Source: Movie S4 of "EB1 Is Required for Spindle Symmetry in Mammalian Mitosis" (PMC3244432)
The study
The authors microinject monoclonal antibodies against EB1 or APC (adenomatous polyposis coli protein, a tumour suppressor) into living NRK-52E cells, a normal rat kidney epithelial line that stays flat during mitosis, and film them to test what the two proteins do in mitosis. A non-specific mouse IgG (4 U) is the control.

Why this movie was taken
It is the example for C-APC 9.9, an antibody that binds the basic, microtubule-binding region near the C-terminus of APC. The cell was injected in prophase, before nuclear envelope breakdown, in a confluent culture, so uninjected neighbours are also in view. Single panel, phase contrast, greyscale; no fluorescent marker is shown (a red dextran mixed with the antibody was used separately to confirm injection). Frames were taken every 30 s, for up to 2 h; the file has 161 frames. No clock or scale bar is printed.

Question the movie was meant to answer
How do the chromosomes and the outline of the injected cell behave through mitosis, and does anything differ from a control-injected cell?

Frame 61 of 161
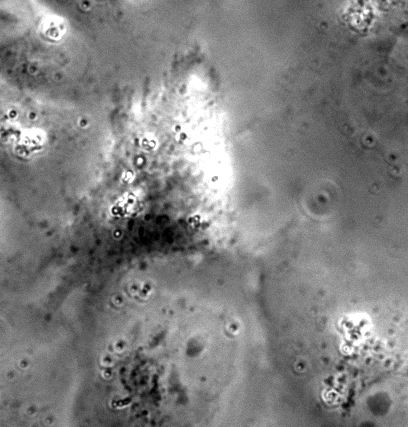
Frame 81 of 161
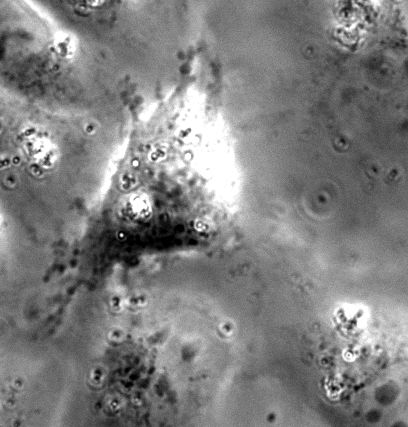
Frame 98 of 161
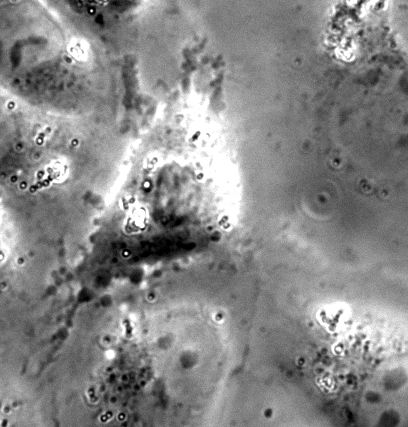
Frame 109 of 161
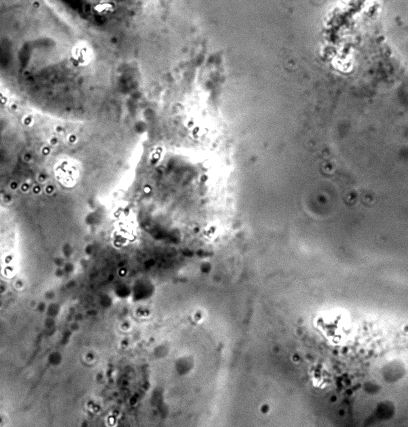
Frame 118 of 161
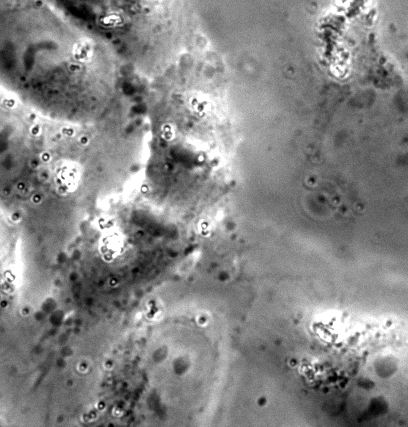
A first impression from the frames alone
Blebbing starts at the fibre-bearing corner about when the chromosomes split, before any furrow. Frames: round dark bodies swell and vanish at the lower-left anchor from about frame 87, then line the lower margin by 97-98. The chromosomes split at about 91, and no furrow is visible for roughly ten more minutes. Established: some normal cells bleb at the poles in anaphase, and 4 U control cells of this line do not. Inference: masking APC's basic region may leave cortical actomyosin too active or the membrane poorly held to it, and sites where adhesions have just released fail first. Damage from injection at one corner is an alternative.

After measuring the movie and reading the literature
Blebs near a mitotic cell's anchoring threads
In one dividing rat kidney cell injected with an anti-APC antibody, round swellings appear around its anchoring threads some ten minutes before the chromosomes split, most clearly at one corner, and become stronger all round the cell as they split.

What could not be tested comes first. These are phase-contrast movies of single cells without a cortical marker or inhibitor, so cause and mechanism remain open, and C-APC 9.9 has only this one movie.

A cell that rounds for mitosis leaves thin retraction fibres where it was spread. In this cell, dark round bodies swell and vanish at the lower-left fibre-bearing corner and later along the lower margin. Chromosomes part at about frames 90-92 and a clear furrow appears 9-12 minutes later. Blebbing before any furrow is confirmed.

Onset at the split is not. Drift-corrected activity at the lower-left corner is persistently raised from frame 66, about 12 minutes before anaphase. Beaded swellings are visible on the top and upper-left tufts by frames 64-76, but their measured excess before anaphase is small: 1.38 and 1.31 times baseline against 1.23 in background, versus 2.13 at the lower left. The lower-left corner therefore does lead in strength, though it is not the only site. A margin flap or bleb at frames 78-80 also speaks against fibres leading everywhere. Around anaphase all four regions step up, to 2.0-3.2 times baseline against 1.4 in background.

Swellings lie on fibres in 3 of 3 blebbing filmed cells: this one, a C-APC 28.9 cell and a 1A11 cell. They precede margin blebbing in the C-APC 28.9 cell and not in the 1A11 cell. The 4 U cell has smooth fibres. The ALI 12-28 and GST examples show no blebs but few fibres, so they test little. A neighbour in the 1A11 movie blebs hard, with injection status unknown.

The source paper already reports blebbing in 18.7% of C-APC 9.9 cells completing mitosis and says anti-APC blebbing typically begins in pro/prometaphase. Figure 3D shows this cell with beaded tufts at metaphase, and Figure 6A arrows blebs on strands. The corrected timing agrees with the authors. Only the fibre position appears undescribed. Figures 2, 11, 12 and S3 were not opened.

Ordinary mitotic blebbing is the likeliest explanation. That poorly supported membrane fails first is inference. Masking of APC is unproven: only 1A11 is marked significant, C-APC 9.9 enhances APC-EB1 binding, and GST alone gave blebbing in 60% of cells. Early dates could be inflated by granules and background change. Scoring bleb position, blind to antibody, across the full set would decide the positional point.

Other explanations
The first two ask what the bodies are, the next two what causes them, so probabilities overlap.
1) Beading of membrane tubes or migrasome-like swelling rather than true blebs, about 20%, and more likely for the earliest small beads. For: strings of beads on fibres. Against: bodies vanish within a few frames, grow large and later sit on the body margin.
2) Drift, focus or moving organelles, about 5% for the large events at 87-101, but a real concern for dating the early rise (background ratio 1.23 at frames 80-89; granules; unspecific blob count).
3) Injection or protein-load stress, or a wound at one corner, about 30% as the cause. For: GST alone gave blebbing in 60% of control cells; the lower-left corner leads in amplitude; a neighbour of unknown injection status in S2 blebs strongly (6.9 to 16). Against: 0 of 12 4 U cells blebbed; swellings seen at several separate tufts; cell divides and blebbing fades. The needle entry site is not recorded.
4) Masking of APC's basic region over-activates the cortex or loosens membrane (first reader), about 25% as a contributory cause. For: 18.7% of completed C-APC 9.9 mitoses versus 0 of 12. Against: only 1A11 is marked significant; two other APC antibodies give 11-27%; C-APC 9.9 enhances APC-EB1 binding and is not simply blocking.

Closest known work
Nearest opened: PMC3244432 (source): same cell, same blebbing, early onset for APC antibodies stated. Left as new: only the position relative to fibres. PMC7614879 (opened by keyword passages): RasV12 severs mitotic retraction fibres through ROCK-dependent contractility; shares contractility acting on fibres, but concerns severing, and my 'bleb' search returned only a reference title. Abstracts only, not opened: PMC4910015, caveola-like domains at the proximal ends of mitotic retraction fibres; PMC9950420, swellings on retraction fibres of migrating cells becoming migrasomes; PMC8490981 and PMC8065111, loss of polar actomyosin or actin in anaphase.

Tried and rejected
Onset at frame 87: rejected (66 at the lower left). My own first statement that several corners start equally early: narrowed, because top and upper-left ratios before anaphase (1.38, 1.31) barely exceed background (1.23). Unregistered activity: drift-prone, repeated with registration. Blob counts: lower margin weak (about 2-5), detector also fires on a neighbour's granules. S3 activity high without visible blebs, attributed to droplets and margin motion, so not a clean negative by number. S7 margin activity rises to 8.8 at frames 181-190 around division with no blebs in sampled frames. S2 right-fibre box drifts from 2.8 to 3.8 before the split, too weak to count as lead. Literature searches gave no closer case.

